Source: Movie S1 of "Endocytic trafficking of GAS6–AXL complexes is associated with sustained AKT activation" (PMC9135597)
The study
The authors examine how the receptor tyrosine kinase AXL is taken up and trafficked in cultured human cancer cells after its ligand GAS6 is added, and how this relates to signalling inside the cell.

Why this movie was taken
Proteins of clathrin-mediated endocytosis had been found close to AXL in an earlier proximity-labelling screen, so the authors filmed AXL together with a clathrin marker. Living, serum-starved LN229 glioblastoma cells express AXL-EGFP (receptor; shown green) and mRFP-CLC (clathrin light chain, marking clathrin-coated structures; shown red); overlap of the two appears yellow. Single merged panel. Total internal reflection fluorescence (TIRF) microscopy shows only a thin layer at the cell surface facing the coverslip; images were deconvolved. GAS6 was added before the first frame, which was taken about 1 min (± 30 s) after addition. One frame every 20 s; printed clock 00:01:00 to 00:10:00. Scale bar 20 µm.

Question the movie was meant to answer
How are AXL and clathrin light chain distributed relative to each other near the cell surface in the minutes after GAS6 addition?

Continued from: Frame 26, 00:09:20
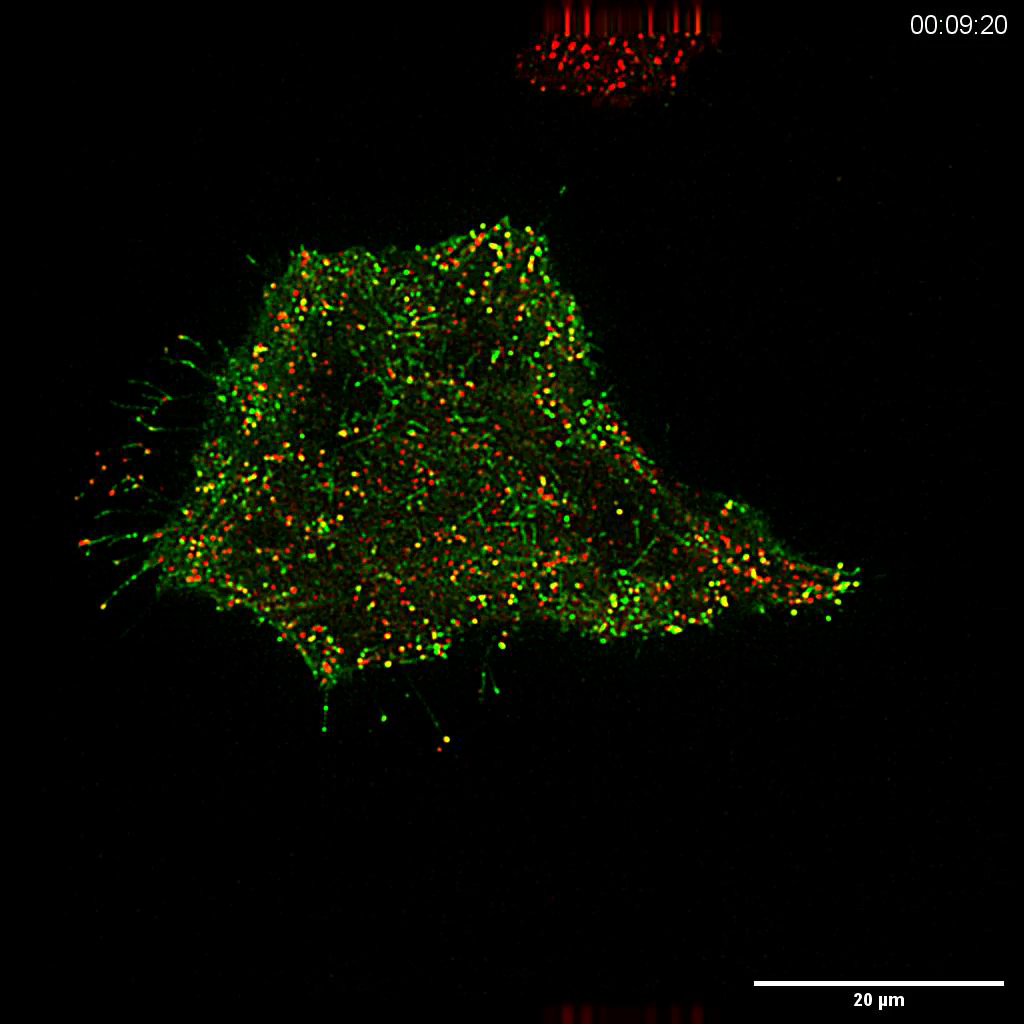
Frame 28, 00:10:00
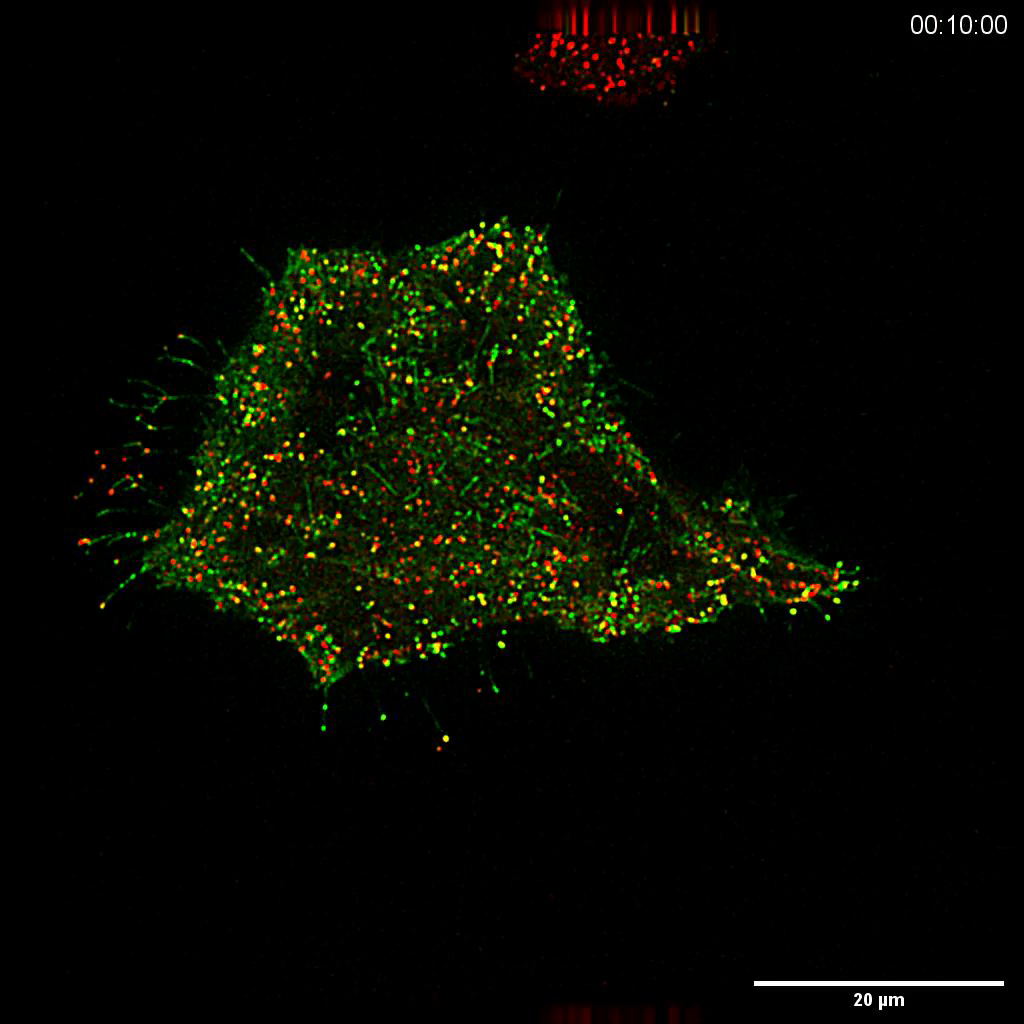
AXL remains split between clathrin-coated structures and clathrin-poor tubular membrane ten minutes after GAS6, and the tubules show both movement and pausing. At left of centre, a thread present at 00:09:20 and 00:09:40 is gone by 00:10:00. Beside it, a slanting thread about 4 µm long seems to slide 1–1.5 µm along its own axis between 00:09:40 and 00:10:00, keeping its angle and most of its length. An upright thread farther left holds its place and lengthens. Sliding lengthwise is what a tubular carrier on a microtubule would do, and a fixed membrane fold would not, though replacement by a similar thread cannot be excluded at 20-second sampling. Whether such movement returns AXL to the surface or takes it deeper is still unknown.

Many marginal puncta and about half of those in the deep interior contain both proteins, while others carry mainly one. The isolated shared punctum near the extension persists to the end. This partial overlap fits clathrin as one entry route for AXL, but neither proves uptake nor excludes others; blocking clathrin and comparing cells without GAS6 would test that.

The cell also lengthens a filopodium at its upper-left corner to about 3–4 µm and puts out a fine fringe above the extension, so protrusion continues.

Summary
AXL lies in the plasma membrane, where GAS6 can bind it and clathrin-coated pits can gather it for uptake. In this glioblastoma cell at 00:01:00, AXL already coincided with about three-quarters of the clathrin puncta at the margins but only about a quarter in the deep interior. The interior share rose to about half by 00:10:00, first in the upper interior (visible by 00:02:40), while interior AXL puncta more than doubled. Clathrin in the margin and in the neighbouring cell did not fade, so bleaching does not explain this. Clathrin structures turned over throughout, though none could be followed to scission.

AXL also occupied clathrin-poor membrane. Bodies about 1 µm or more across appeared from 00:01:20 near the lower left margin and at 00:02:00 in the upper interior; both had faded by 00:05:00. A third, irregular body lasted to the end, with threads repeatedly around it. Threads appeared around 00:04:40, spread through much of the interior by 00:06:40, and were abundant from 00:09:00 to 00:10:00. They are probably tubular endosomes or recycling carriers, but no marker confirms this.

Meanwhile the cell extended and withdrew filopodia, while the fibres on the opposite side stayed anchored.

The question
The movie answers this partly. AXL and clathrin overlap in a subset of puncta at every time, most often at the margins (about 75% of clathrin puncta throughout, with 35–40% expected by chance). In the deep interior overlap rises from 27% to 55%, but chance overlap also rises, from about 12% to 30%, as AXL puncta become denser. Real loading therefore increases, by less than the raw figures suggest. In a second GAS6-treated cell, filmed with PICALM, AXL overlap in interior puncta also rises, from 36% to 76%. Many puncta carry mainly one protein, and AXL also forms clathrin-poor bodies (from 00:01:20) and tubules (most abundant 00:09:00–00:10:00).

AXL is therefore present in clathrin-coated structures after GAS6, as expected if clathrin is one entry route. The movie does not show that GAS6 caused the overlap, because there is no pre-ligand or unstimulated cell. Nor does it show uptake or exclude other routes.

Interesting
1. AXL-bearing tubules became more abundant between 00:04:40 and 00:10:00, and one seemed to slide 1–1.5 µm along its axis in 20 seconds. They could recycle AXL or carry it inward. I am confident of the increase in this cell, but the PICALM cell shows no similar rise, so it may not be general. Filming more cells with RAB11, SNX1 or microtubule markers, a pH-sensitive AXL tag and a no-GAS6 control would test this.

2. AXL sites often outlast the clathrin on them. Over 3 minutes about 56% of interior AXL puncta are still in place, against 31% of clathrin puncta. At one punctum near the base of the extension AXL stays bright in every frame while clathrin repeatedly dips and returns, for example at 00:07:40. This could mean repeated pit formation at one spot, known from other cells (PMC2731173), or failed uptake. I am fairly confident of the persistence, and unsure of the cause because the AXL signal there is saturated and depth changes could contribute. Faster imaging with dynamin would help.

3. Some clathrin does not turn over. Puncta at the ends of the anchored fibres stay put for all nine minutes, some rich in AXL and some with little, and two clathrin-rich sites toward the extension reshape but never disperse. They could be plaques or adhesion-linked clathrin, such as the integrin αvβ5 adhesions of other cells (PMC10225744), though retraction fibres in one muscle cell line carry hardly any clathrin adaptor (PMC10920918). An αvβ5 marker would test this.

4. Clathrin-poor AXL bodies, one ring-shaped at 00:02:40, may be macropinosomes, but my confidence is low because their formation was not seen. Fluid-phase dextran, with and without macropinocytosis inhibitors, would test this.

